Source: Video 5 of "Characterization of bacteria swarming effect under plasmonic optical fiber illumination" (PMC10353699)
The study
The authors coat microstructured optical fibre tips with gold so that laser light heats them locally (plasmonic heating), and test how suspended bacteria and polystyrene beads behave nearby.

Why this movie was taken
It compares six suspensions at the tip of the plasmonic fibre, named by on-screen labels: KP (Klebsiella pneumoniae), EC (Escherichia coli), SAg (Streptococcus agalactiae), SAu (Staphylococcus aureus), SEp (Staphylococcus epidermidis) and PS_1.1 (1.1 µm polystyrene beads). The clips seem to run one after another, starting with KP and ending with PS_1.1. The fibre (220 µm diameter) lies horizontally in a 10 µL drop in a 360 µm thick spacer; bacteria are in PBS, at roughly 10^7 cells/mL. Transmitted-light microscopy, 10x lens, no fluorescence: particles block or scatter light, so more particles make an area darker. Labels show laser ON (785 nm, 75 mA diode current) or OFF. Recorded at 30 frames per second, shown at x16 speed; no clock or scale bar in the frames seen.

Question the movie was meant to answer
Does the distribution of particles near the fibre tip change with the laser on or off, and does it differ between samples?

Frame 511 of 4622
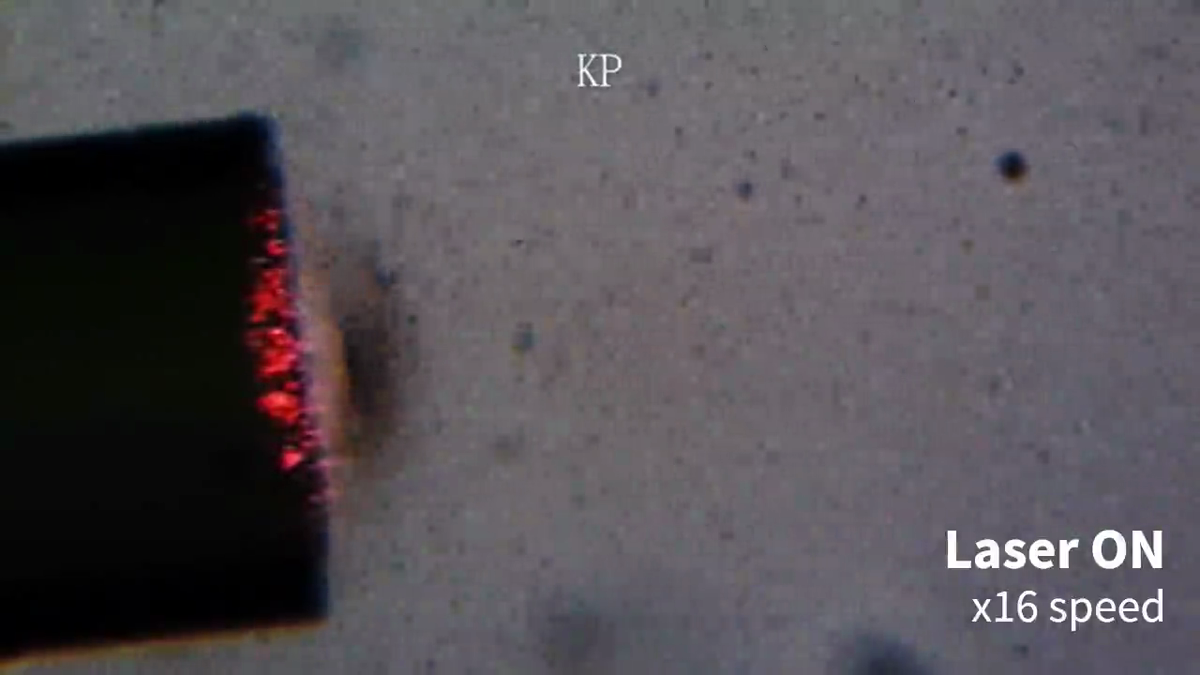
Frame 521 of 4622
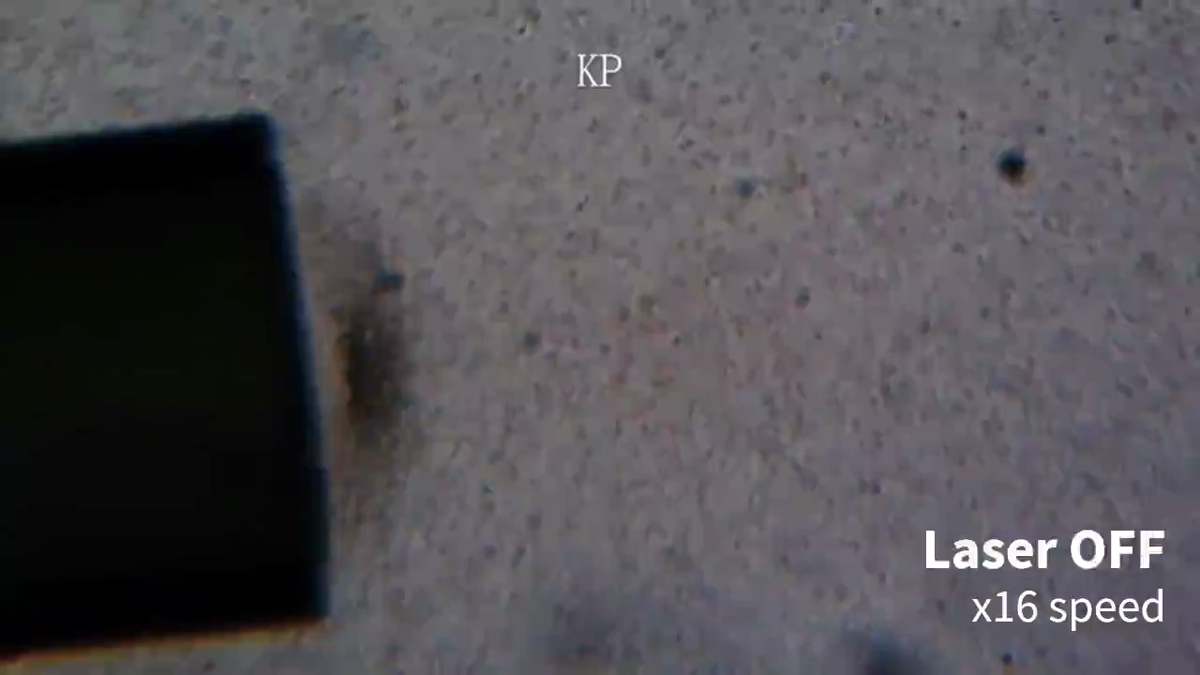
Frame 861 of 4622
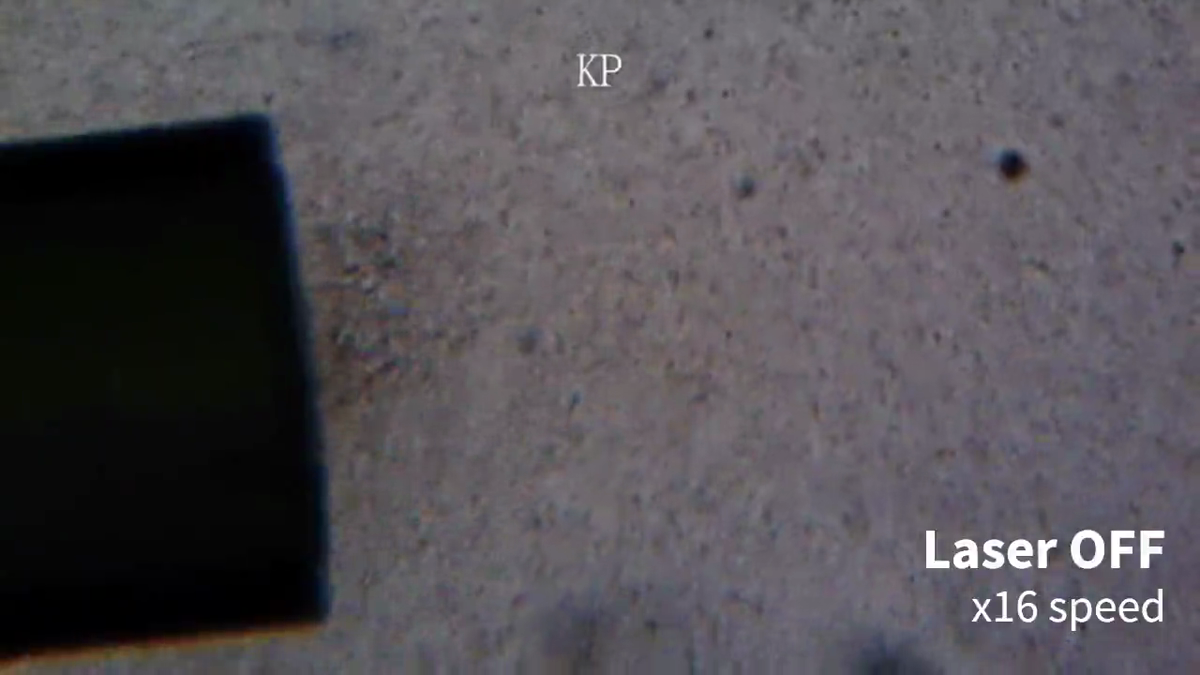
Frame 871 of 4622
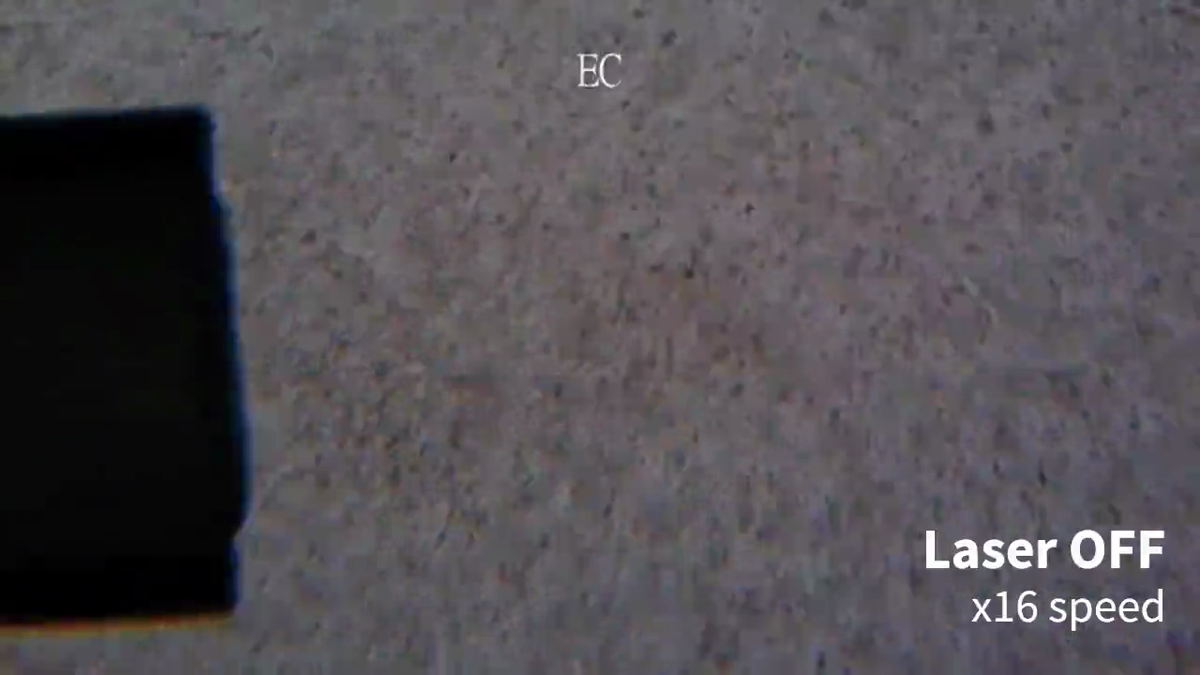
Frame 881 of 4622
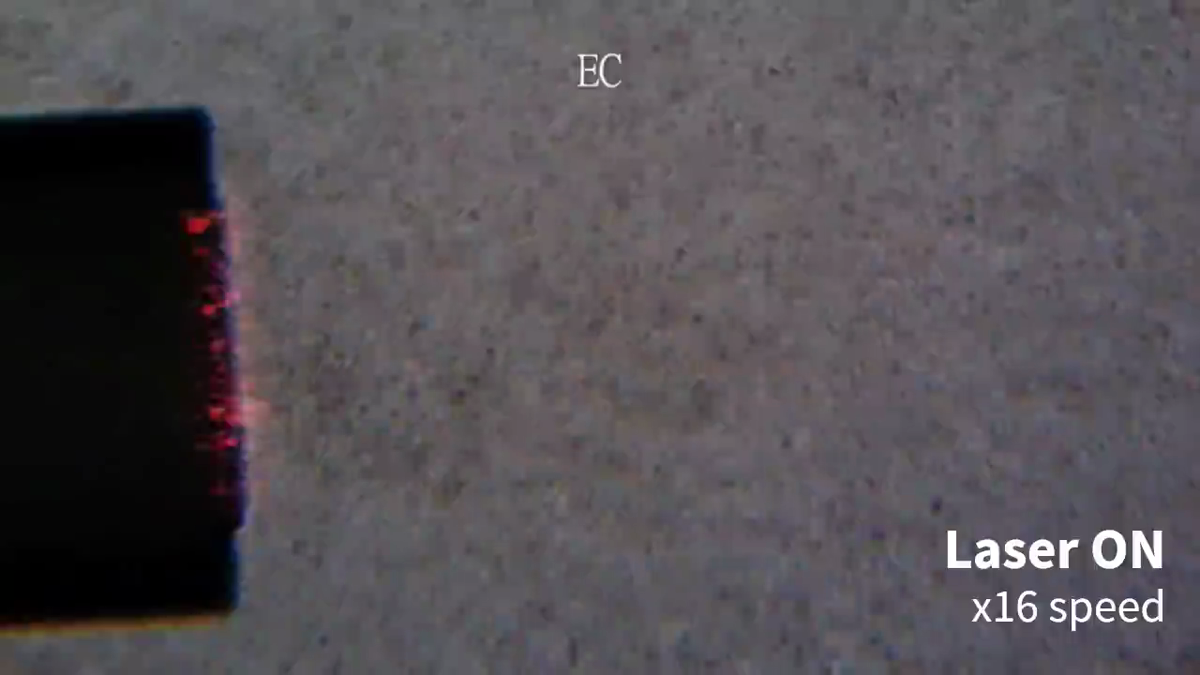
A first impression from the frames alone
Collected bacteria of four species are held off the hot face behind a cell-poor gap. Seen in frames: each cloud sits beyond a pale layer of about 10-25 µm. In E. coli its fibre-side border is sharper than its outer border (925-1231). In S. epidermidis a pale dome appears early (3091), before a strong patch exists (3346). The gap outlasts the glow for at least seconds and later refills in Klebsiella and S. epidermidis, so refraction by hot water is not enough to explain it. Inference: rods and cocci, Gram-negative and Gram-positive, share a stand-off position, which suggests a balance between inflow and outward thermophoresis, or flow turning away at the tip. The earlier inference that E. coli moves thermophoretically toward a plasmonic tip (PMC8367256) does not readily explain a cleared layer beside the metal. If real, most collected cells avoid the hottest water, which matters for any claim of heat killing.

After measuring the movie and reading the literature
Bacteria gather just off the heated fibre tip
In one clip each of four bacterial species, the densest part of the cloud at a laser-heated gold fibre tip sits about 17 to 38 micrometres in front of the metal, but only the E. coli clip passes a basic test that cells were cleared from the space between, and the cause was not tested.

No cause was tested here. Flow, temperature and cell depth were not measured, and there is one clip per species. What follows is what the pixels show.

The reader saw four kinds of bacteria held off a hot gold face by a layer poor in cells. The first half holds: in 4 of 4 accumulating clips the darkest part of the cloud lies away from the metal, about 17 µm in Klebsiella, 31 in E. coli, 38 in S. aureus and 37 in S. epidermidis. The inner border shifts by less than 3 µm between late heating and 4-25 s after the laser goes off, so glow and hot-water refraction do not set it. By 50-75 s the S. epidermidis border has moved inward to 13 µm.

The second half mostly fails. A cleared gap should be brighter than water at the same distance above and below the cloud, and brighter than before heating. Only E. coli passes both, 1 of 4, and by just 0.02 over the brighter control; its fine texture does not suggest emptiness. S. epidermidis beats its controls but is no brighter than its own pre-heating frame. S. aureus beats one control. Klebsiella's gap darkens throughout heating. Widths also differ: 9-10 µm in Klebsiella against 20-26 µm in the others. During heating, glow adds paleness, as S. agalactiae shows with no cloud. The sharper inner border in E. coli is confirmed (0.068 against 0.022 per µm); in S. epidermidis the difference disappears after the laser stops.

The source paper describes and draws attraction to the tip, while its Fig. 5a and Fig. 11 show offset clouds without comment. The group's 2021 paper offers an ordinary cause: zero in-plane velocity within 25.7 µm, where flow turns upward. Those distances start at the tip centre, so the likeness to the 23-26 µm borders of E. coli and S. aureus is only suggestive. The nearest published stand-off is beads and Jurkat cells round a heated cluster, attributed to inflow against thermophobic drift. This movie cannot separate these, and a single top view allows projection.

Inference: turning flow 50%, thermophobic balance 20%, projection 20%, optics 5%, other 5%. What is new is small: stand-off distances for four bacterial species at a fibre tip, one clip each. Whether cells avoid the hottest water is untested. The four other movies hold no cloud.

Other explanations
1. Inflow balanced by outward (thermophobic) thermophoresis, about 20%. For: published precedent leaving a clear region round a heat source; sharp EC inner border. Against: the authors infer attraction to the metal; only 1 of 4 gaps passes both clearing tests; KP's gap darkens in heating. Needs salt variation and a temperature map, which cannot be run here.

2. Projection, about 20%: the cloud lies above or below the heated array, or the tilted fibre and protruding array shift the apparent gap. For: single top view, 360 µm deep chamber, protruding array. Against: sharp, curved EC border. Needs a side view, not available.

3. Glow, hot-water refraction or edge halo as whole cause, about 5%. For: brightness drops at OFF and SEp is pale before heating. Against: inner border shifts under 3 µm from ON to 4-25 s OFF in 4 of 4. Likely contributes to the pale look during ON.

4. Vapour bubble, very unlikely: no dark refracting rim; grain-like texture in the gap after OFF.

Remaining about 5%: other causes, such as a slip flow at the gold or prior exposure (SAu band before visible glow).

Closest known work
Nearest: PMC7644619 (opened, passages). Beads and Jurkat cells move toward a laser-heated nanotube cluster, stop at a distance and leave a clear region, explained by convection inflow balanced by thermophobic drift. Same: stand-off cloud round a heat source. Differs: no bacteria, no fibre face, 100 µm chamber.

PMC8367256 (opened): same group, plasmonic fibre, E. coli; zero in-plane velocity below 25.7 µm, ascribed to flow turning upward. Differs: fits a concentration peak at the tip centre (r = 0), infers attraction; no cleared layer in the passages read.

PMC5113121 (opened, passages): beads and E. coli trapped in the hot zone over the heater, the opposite arrangement.

PMC5662569 (not opened; search hit only): tapered-fibre convection accumulating particles.

Left as new: measured stand-off distances for four bacterial species at a plasmonic fibre tip, one clip each.

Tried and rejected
Bubble: rejected, no refracting rim. Glow or refraction as whole cause of the displaced peak: rejected. One common gap width: rejected, KP is about half the others or less. Cleared gap in KP: rejected. Cleared gap in SEp: not upheld, no brighter than its pre-heating frame. Texture as a cell counter: does not support an empty gap in EC. Flow tracking: not possible at the kept frame spacing. Other movies: no cloud to test. An earlier draft of mine said borders stay put to 75 s after OFF; SEp moves from 21.1 to 13.3 µm, so that is withdrawn.

